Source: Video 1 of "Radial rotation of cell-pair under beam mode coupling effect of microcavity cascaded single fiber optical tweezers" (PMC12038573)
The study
The authors trap yeast cells (about 5 µm across) inside a hollow tapered glass microtube, the 'microcavity', using 650 nm laser light (25 mW source) from one optical fiber with a tapered tip. Twisting the fiber is meant to change how light energy is shared between spots of the output beam. Capillary flow in the tube also pushes on the cells.

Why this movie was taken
The caption says only 'Video 1'; from the frames it appears to be the main trapping experiment, with two cells held in the microtube while the fiber is slowly twisted (0.125° per second in the text). Colour microscope images from a CCD camera; no fluorescent marker is described. One panel: the tapered tube enters from the right, its open end to the left, in the surrounding cell solution. The tube's port is given as 12 µm and its inner diameter as 24 µm. No clock or scale bar; playback speed, and when twisting or laser power changes, are not stated.

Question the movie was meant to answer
How, if at all, do the two cells' positions change relative to each other and to the tube over time?

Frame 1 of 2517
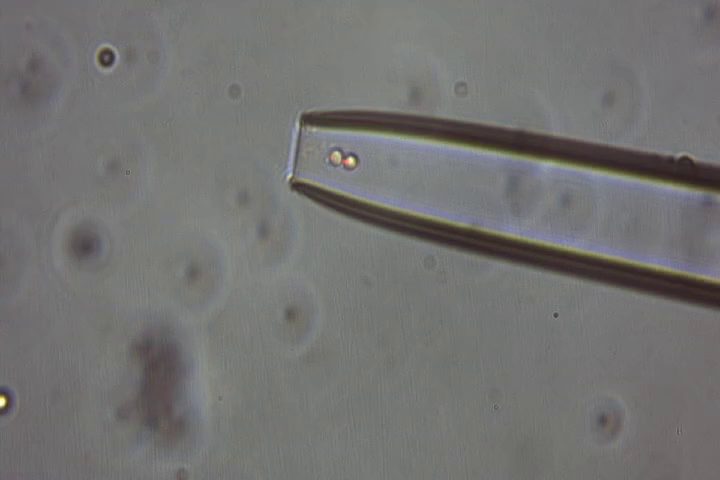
Two yeast cells are sitting together just inside the open port of the glass microtube. They touch, and the line joining them runs roughly along the tube axis, so one is nearer the port and the other deeper in. Yeast cannot swim, so their positions should depend on outside forces: light, capillary flow, drag, Brownian motion and contact with each other or the glass. A yeast cell has a higher refractive index than water, about 1.40 when alive (PMC9325748), and bends light like a small lens. In optical traps generally, the momentum exchanged this way draws such cells toward intense light (gradient force) and pushes them along the beam (scattering force). The first cell also redirects light onto the second, so their positions can become coupled.

The experiment asks whether twisting the fiber, by redistributing energy among beam spots, shifts this balance against flow and moves the cells relative to each other.

Both cells are sharply focused near the tube's midline, clear of the walls, which fits trapping, though one frame cannot prove it. Their bright centres are probably lensed lamp light, because a free cell far from the tube has one too. A separate glow marks each cell's port-facing side, strongest where the deeper cell meets its neighbour; this is probably scattered 650 nm light, so the laser seems to reach both cells. The pair could also be an unseparated mother and bud; later separation would test that. Untrapped cells probably make up many of the blurred bodies outside, lying at other depths.

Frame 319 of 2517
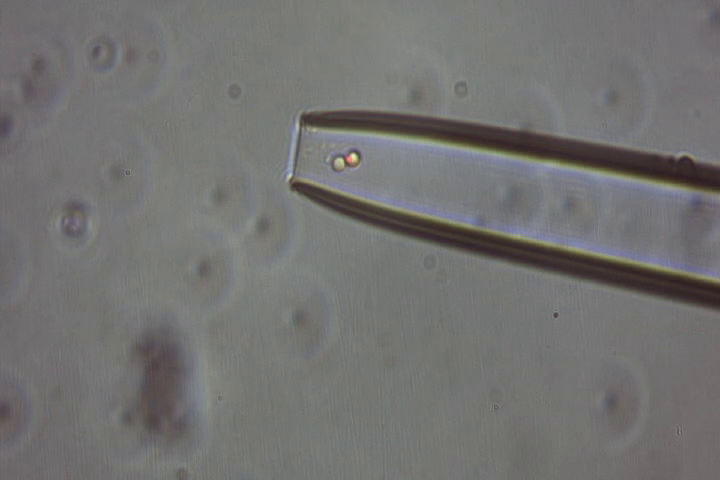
The two yeast cells stay in contact and pivot as a pair. The deeper cell moves toward one wall and the port-side cell toward the other, so the line joining them, first along the tube axis, now lies roughly 30° off it. At first the line only rocks by about 10° either way; the sustained turn comes mostly in the second half of the interval. As it begins, the pair slips toward the port by about a third of a cell diameter (near frame 241) and returns by about frame 300, so its midpoint ends close to where it started along the tube.

The recovered slip suggests a trap that pulls the cells back along the tube, while the light or flow pushes them unequally across the axis. Fiber twisting could produce that torque by shifting energy between beam spots, but flow shear could too, and the twist is not visible here.

Outside, two free cells pass through focus and blur again, probably sinking because yeast is denser than water. The pair stays sharp, along with the tube edges, which strengthens the case for trapping. A joined mother and bud would pivot the same way, so that possibility remains open.

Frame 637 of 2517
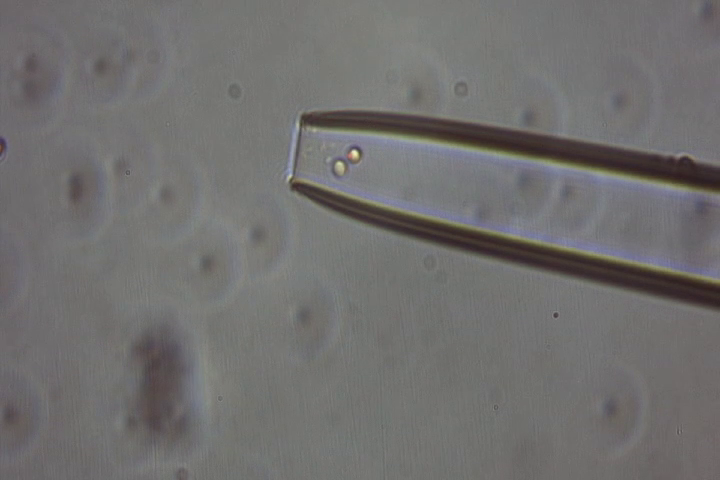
The two yeast cells come apart while both stay held near the port. They first keep pivoting to nearly 60° off the tube axis by about frame 470, then turn partly back. Between frames 531 and 584 a narrow gap, about a third of a cell diameter, opens as the deeper cell moves inward and the port-side cell slightly toward the port, with their line near 35°. The gap persists as the line swings across the tube again, ending roughly 55° off its axis. Their midpoint barely shifts.

This separation argues against a firmly joined mother and bud: contact was probably maintained by opposing forces, not a shared wall. The cells may now sit in separate light spots, as expected if twisting divides energy between parts of the beam. Uneven flow, or a change in the light one cell redirects onto the other, could also part them.

The laser-like glow remains on the deeper cell's port-facing edge but has faded from the port-side cell, so the light is probably shared unequally. The port-side cell now looks oval; it may be an ovoid yeast that has turned. Outside, one free cell comes into focus while others blur further, consistent with continued sinking, whereas the pair stays sharp.

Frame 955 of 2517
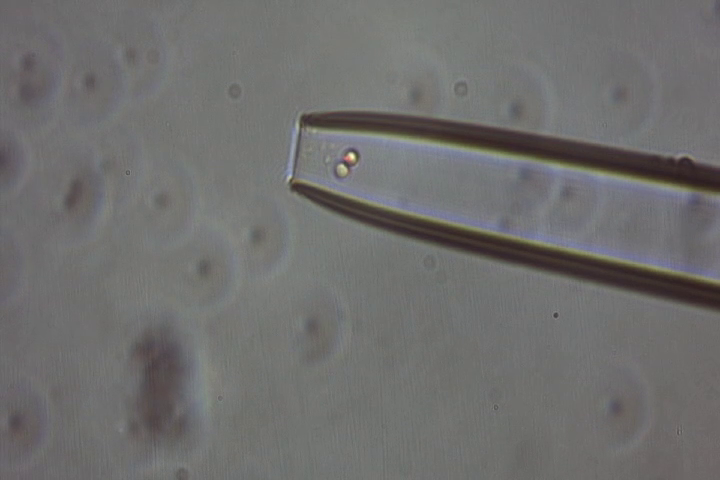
The two yeast cells part further, then come back into contact, so their spacing is set by a shifting balance of forces rather than a one-way split. They draw close around frame 690. By frames 743–796 both have shifted toward the port by roughly a third to half a cell diameter, and the port-side cell has moved by most of a cell diameter toward its wall, which opens a clear gap. They then return inward and touch again by about frame 902, the line joining them now roughly 65° off the tube axis.

Being displaced and then recovering along the tube suggests a restoring trap. Recovery across the tube is less complete: both cells end nearer the port-side cell's wall than at frame 690. Meanwhile the laser-like glow on the deeper cell's port-facing edge strengthens about threefold, peaking near frame 921. That fits a change in the light reaching this cell, through fiber twisting or the cell's own movement through a fixed beam; a pulse in capillary flow remains possible. The wider gap further disfavours a joined mother and bud, but re-contact weakens my earlier idea that the cells had settled into separate light spots.

The port-side cell looks rounder again, as an ovoid yeast would after turning. Outside, free cells drift only slightly, while one blurs out of focus, so no strong bulk flow is evident there.

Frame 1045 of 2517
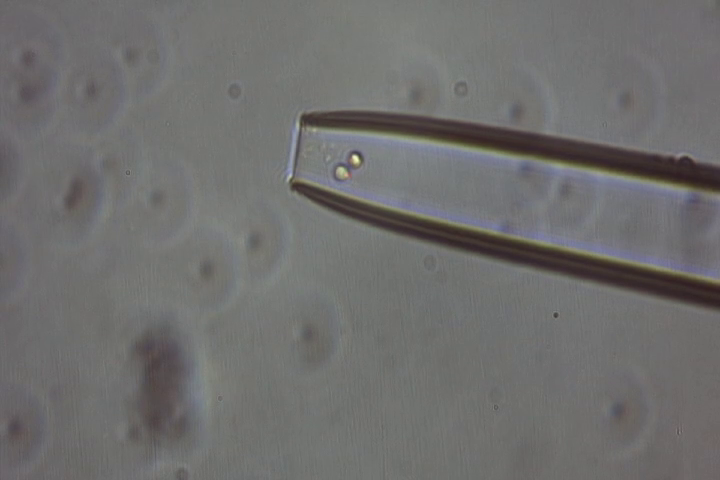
The two yeast cells begin to part again. The port-side cell nearly holds its place along the tube but edges about a quarter of a cell diameter toward its nearer wall. The pair first stays steeply across the tube, reaching just over 70° off the axis as its spacing grows. Then, after about frame 1015, the deeper cell moves up the tube by well under a cell diameter, and the line joining the cells falls back to roughly 55°. A narrow gap, about a third of a cell diameter, is clearest near frame 1036 and has begun to narrow by the end.

Unlike the earlier shift, when both cells moved toward the port, these unequal motions suggest that the force balance changed differently on each cell. Over the same frames the laser-like glow on the deeper cell's port-facing edge fades almost to nothing. Less 650 nm light probably reaches that edge, through twisting, lower power or the cell's own movement; a turn or height change could also hide the glow. Uneven flow could move the cells too. Repeated parting further weakens the mother-and-bud reading.

Outside, free cells shift only slightly, in differing directions, giving no sign of strong bulk flow there.

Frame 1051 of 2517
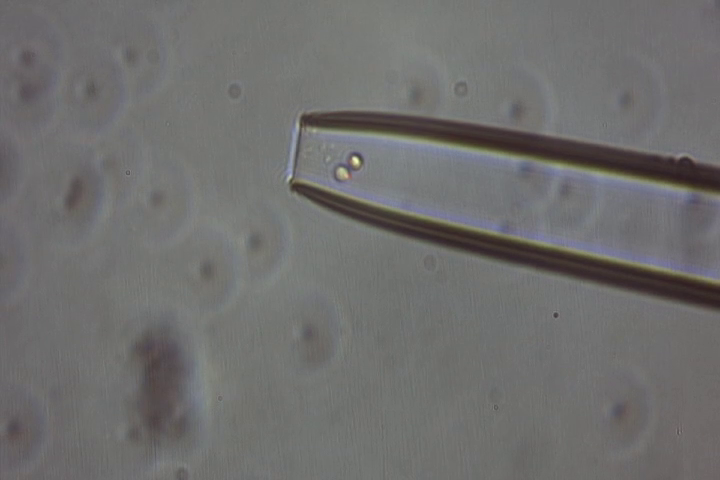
The yeast pair stays held near the port, and its positions hardly change over these six frames. The deeper cell shifts back across the tube by a few tenths of a micrometre, toward its neighbour. The port-side cell hardly moves, so the two sit slightly closer, with only a sliver of space between them and the line joining them still just over 50° off the tube axis. The parting seen just before has therefore not continued.

A shift this small is no larger than the jitter the cells commonly show between neighbouring frames, so it need not mean that the light was redistributed. However, a small laser-like glow is present on the port-side cell's edge facing up the tube, while the deeper cell's own port-facing glow remains almost absent. Some 650 nm light therefore probably now strikes the port-side cell directly, past its neighbour, which fits the two cells standing obliquely across the beam. If playback is near real time, the slow twist would have turned the fiber only a tiny fraction of a degree. The blurred cells outside, and those seen farther along the tube (in it, above it or below it), stay in place, so a general flow pulse is unlikely. A local change in flow or light at the port remains possible.

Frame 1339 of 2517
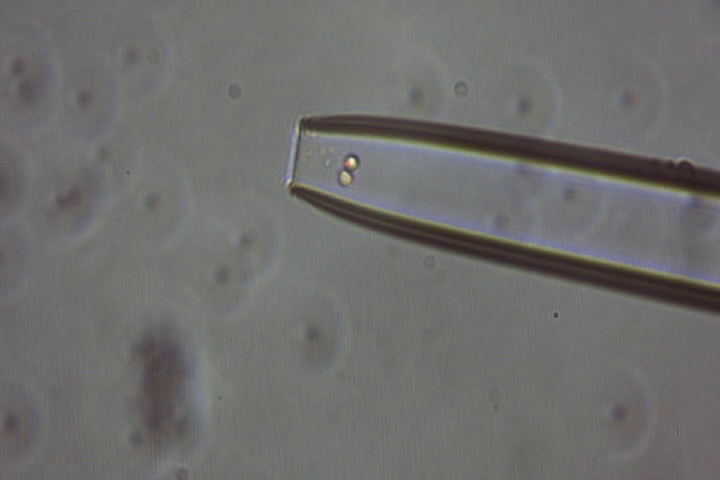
The yeast pair pivots until its cells lie side by side across the tube, the steepest alignment so far. Little changes until about frame 1147, except that the cells close the narrow space between them. By about frame 1243 the deeper cell has moved toward the port and its neighbour slightly inward, so their line lies close to 90° off the tube axis. A slight extra separation appears near frame 1291, then the cells draw together again at roughly 80°. Their midpoint barely moves relative to the tube, which itself shifts sideways by about a quarter of a cell diameter, so the pair is carried along with the tube.

These opposite movements suggest a torque, with the forces on the pair as a whole still nearly balanced. Side by side, neither cell lies much in the other's path along the beam. Yet the laser-like glow, nearly absent until about frame 1200, returns mainly on one cell, the originally deeper one, so the two probably do not meet equal light. Light spots spread across the tube could favour this pose, and twisting could have moved them there, though flow shear remains possible.

Outside, two free cells drift toward each other while others shift differently, arguing against a general flow pulse.

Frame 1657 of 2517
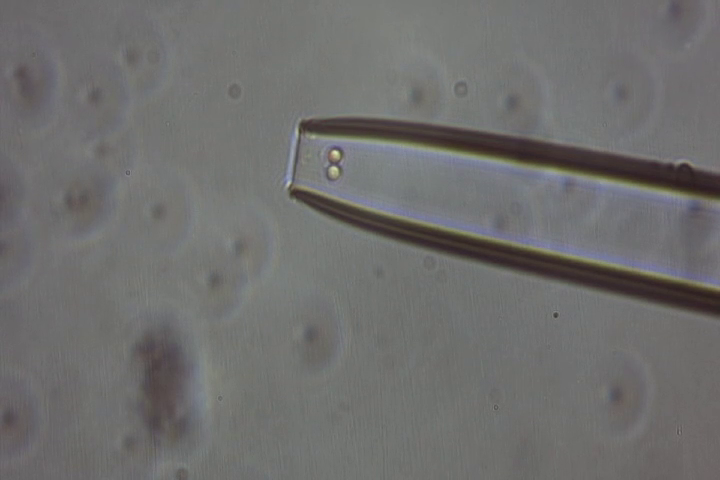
The yeast pair, side by side across the tube, now travels toward the port as a unit, ending about one cell diameter closer to it. This is the largest displacement of their midpoint so far. Little changes until about frame 1392. By frame 1445 the originally deeper cell has moved toward its nearer wall, opening a gap, and has drawn level with its neighbour along the tube. Both cells then shift portward, fastest between frames 1445 and 1498, and the gap largely closes by about frame 1500. Their line stays within about 20° of perpendicular to the tube.

Moving in parallel with little net pivoting suggests that the axial force changed similarly on both cells, unlike the earlier torque-like changes. As the fast shift begins, the laser-like glow on the originally deeper cell drops almost to nothing and stays weak. A change in illumination therefore accompanies the move: twisting may have moved the point where light and flow balance, or laser power may have changed, although a cell leaving the bright path would also dim. Weaker inward flow could act as well. The gradual, unreversed shift favours a new equilibrium over Brownian jitter, though recovery may follow.

Outside, free cells drift slightly in differing directions, so simple bulk flow does not explain it, but local flow at the port might.

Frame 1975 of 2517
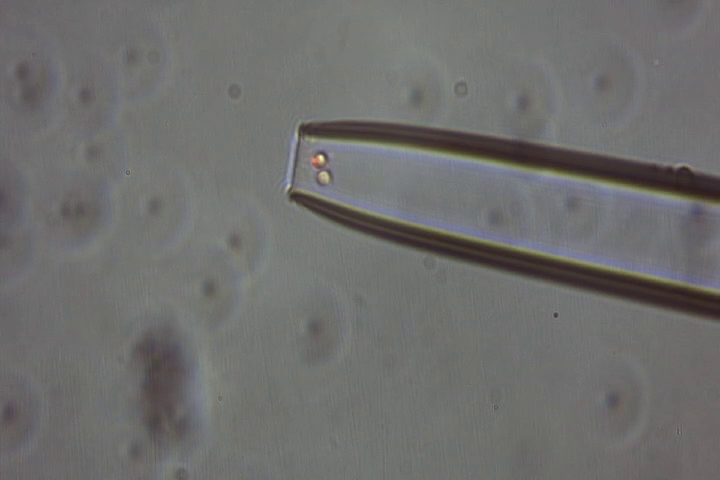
The yeast pair is still being drawn toward the port, ending more than half a cell diameter closer without recovering, so the position reached at frame 1657 was not a settled equilibrium. Until about frame 1763 both cells travel side by side. Then the originally deeper cell keeps advancing while its neighbour stalls or slips slightly inward, so the order along the tube reverses and their line falls to roughly 35° off the tube axis near frame 1869. The pair then swings back to about 65° as the lagging cell moves portward again. The two remain in contact or nearly so.

An unequal axial force probably turned the pair, then partly evened out. The laser-like glow at the leading cell's port-facing edge, weak at the start, recovers from about frame 1700 and is strongest around frames 1930–1976. It is the same cell that carried the glow earlier in the movie, so the light has probably returned to it, scattered or focused through its front edge. This supports a change in its illumination, as twisting could produce, but the cell's own movement through a fixed beam would do the same.

A blurred cell in or outside the tube shifts mainly across it, giving no sign of strong axial flow; local flow at the port remains possible.

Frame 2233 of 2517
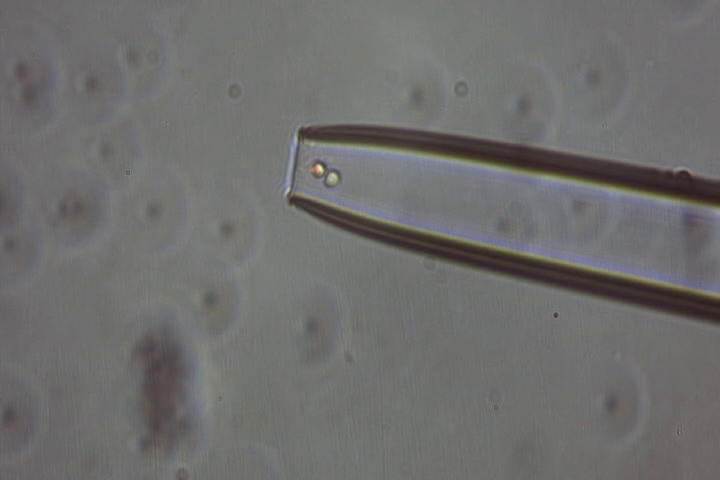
The yeast pair stops moving toward the port and pivots from nearly side by side to nearly in line with the tube. The portward drift ends by about frame 2006. Until about frame 2070 the pair rocks by up to 20° with little net turn. Its line then falls to roughly 35° off the axis by frame 2147, pauses, and reaches about 20° by the end. Over the whole interval the leading cell ends at about the same distance from the port while sliding to the midline, and its neighbour moves inward by over half a cell diameter. They stay in contact or nearly so.

The portward drift has therefore met a limit, at least for the leading cell. Probably the light now favours one central path, along which the deeper cell could refocus light onto its neighbour; twisting could have produced this. The laser-like glow at the leading cell's port-facing edge falls to about half its starting strength and flickers but persists, which fits light travelling outward through it.

Two blurred cells seen along the tube shift slightly inward, mostly before the main turn. If they lie inside it, weak inward flow may have helped push the deeper cell back.

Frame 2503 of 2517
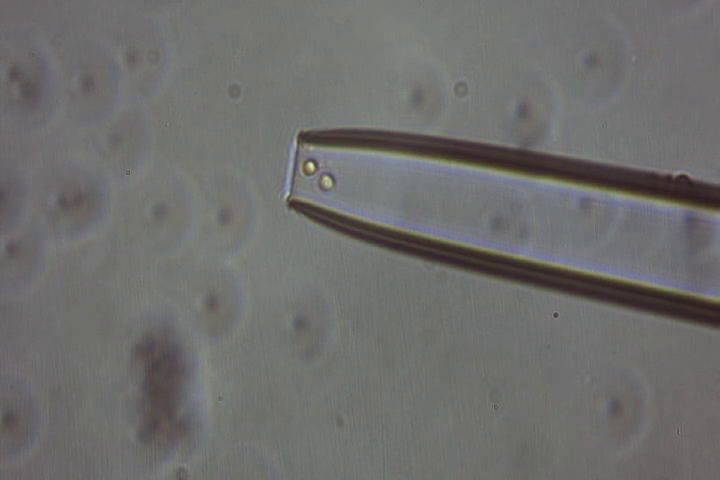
The two yeast cells separate while still nearly in line with the tube, then both shift toward the port, so the in-line pose was not a settled end state. They barely change until about frame 2323. By about frame 2390 the deeper cell has moved inward by about a quarter of a cell diameter while its neighbour nearly holds, opening a clear gap of almost half a diameter. The gap partly narrows near frame 2426, then reopens. Between frames 2458 and 2503 both move portward by roughly half a cell diameter, the leading cell also edging toward its nearer wall, leaving the line at about 30° off the axis. The limit I inferred for the leading cell was therefore only temporary.

The laser-like glow at that cell's port-facing edge is still strong at frame 2456, as the shift is starting, and collapses within about 25 frames. Probably less laser light now reaches it, through twisting, reduced power or its own exit from the bright path; because the fade and the move overlap, the movie cannot say which drives the other. A turn or height change could also hide the glow. Blurred free cells shift little, in differing directions, but outward flow at the port cannot be excluded.

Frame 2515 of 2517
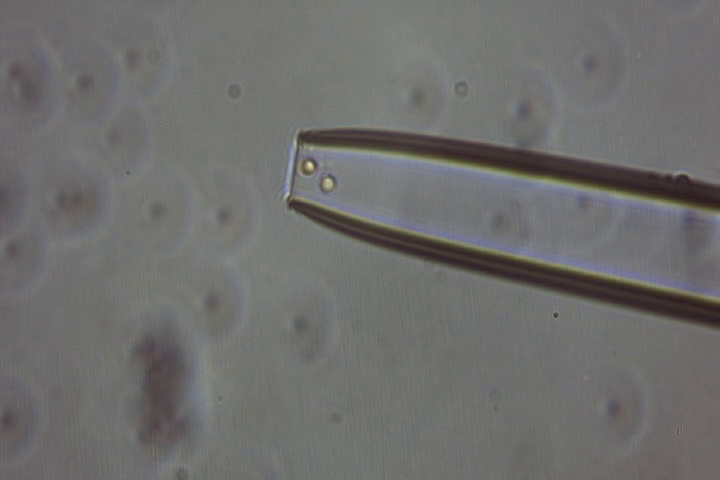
The two yeast cells stay just inside the port and edge slightly farther apart, while the larger portward shift before this has nearly stopped. The gap widens by roughly a fifth of a cell diameter, about 1 µm for a 5 µm cell, mostly by frame 2509: the leading cell creeps toward the port and its wall, and the deeper cell moves slightly inward and toward the other wall. Their line stays about 30° off the tube axis. The widening is larger than most of the pair's spacing changes over so few frames, so the opposite movements probably include unequal pushing by light or flow, although Brownian motion of two softly held cells still contributes. The laser-like glow at the leading cell's port-facing edge has not returned, so its illumination probably remains changed.

Several free cells beyond the port drift slightly away from it, while one blurred cell seen along the tube shifts inward, so no uniform flow explains this.

Across the movie, the pair moved portward overall while repeatedly pivoting, parting and touching. That fits a trap being reshaped, but twisting itself was never visible, so its role is still inferred.

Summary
The two yeast cells cannot swim, so light, flow and contact must position them. Their refractive walls and cytoplasm redirect light, and each cell can alter the light reaching its neighbour; trapped red blood cells, for example, refocus fiber light into a second trap (PMC13395187). The cells start in contact, in line with the tube (frame 1). They pivot by frame 319, part around frames 531–584, and touch again by about frame 902. By about frame 1243 they lie side by side across the tube. From about frame 1445 to frame 1975 they travel roughly 1.5 cell diameters toward the port. They then swing almost in line (frame 2233), separate by about frame 2390, and shift portward again.

Following each cell through the movie shows that the pair did not return to its first arrangement. The originally deeper cell became the leading one after a net pivot of about 155°. The pair's sustained position near the port fits a trap whose force balance changes. Fiber twisting could cause this: rotating an asymmetric beam from a single fiber can turn a trapped yeast cell (PMC7926556). Flow or laser power could do it too.

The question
The cells' positions change in three ways. Their line pivots about 155° overall, with partial reversals, and their order along the tube swaps (frames 1, 955, 1339, 1975, 2515). Their spacing alternates between contact and gaps, ending near 1.7 diameters centre to centre. Their midpoint creeps inward by about half a diameter up to about frame 1110, with brief recovered portward slips near frames 241 and 743–796. It then moves outward from about frame 1392 and ends about 1.5 diameters closer to the port than it began. The tube itself moves sideways by more than one cell diameter, mostly after frame 1050, so positions are judged relative to it. The pair goes with the tube, so the trap is probably carried by it.

The movie answers how the positions change clearly, but why only partly. Twist angle, laser power and flow are not shown, and there is no untwisted control.

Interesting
1. The two cells touch and part repeatedly, with clear gaps near frames 590–640, 743–796 and 2390. This suggests weak wall adhesion and separate cells, not a mother and bud (fairly sure). A compact mass outside, possibly a yeast clump, keeps its shape. Comparing flocculent and non-flocculent strains, with a wall or bud-scar stain, would test this.

2. A laser-like glow marks mainly the port-facing edge of the originally deeper cell, before and after the order swap (frames 1, 955, 1975). It comes and goes: it is weak near frames 90–100, 500, 1040–1170 and 1470–1560, then collapses between frames 2456 and 2481. Its neighbour glows clearly only early, and briefly near frames 920 and 1046. The glowing cell may sit in brighter light or differ optically, and the fades could mean changed power, a changed beam or movement out of it (sure of the pattern, unsure of the cause). Because the glow recovered before, its final loss need not be permanent. Logging laser power and twist angle, and measuring each cell's refractive index, would separate these; a viability dye would show whether unequal exposure matters.

3. Tiny bodies lie between the pair and the port from frame 1. They keep their places relative to the tube while it moves, at least to frame 1657, so they are probably debris, or possibly bacteria, stuck to the glass, not freely swimming bacteria or light scattered by the cells (fairly sure). A DNA stain would tell debris from bacteria.

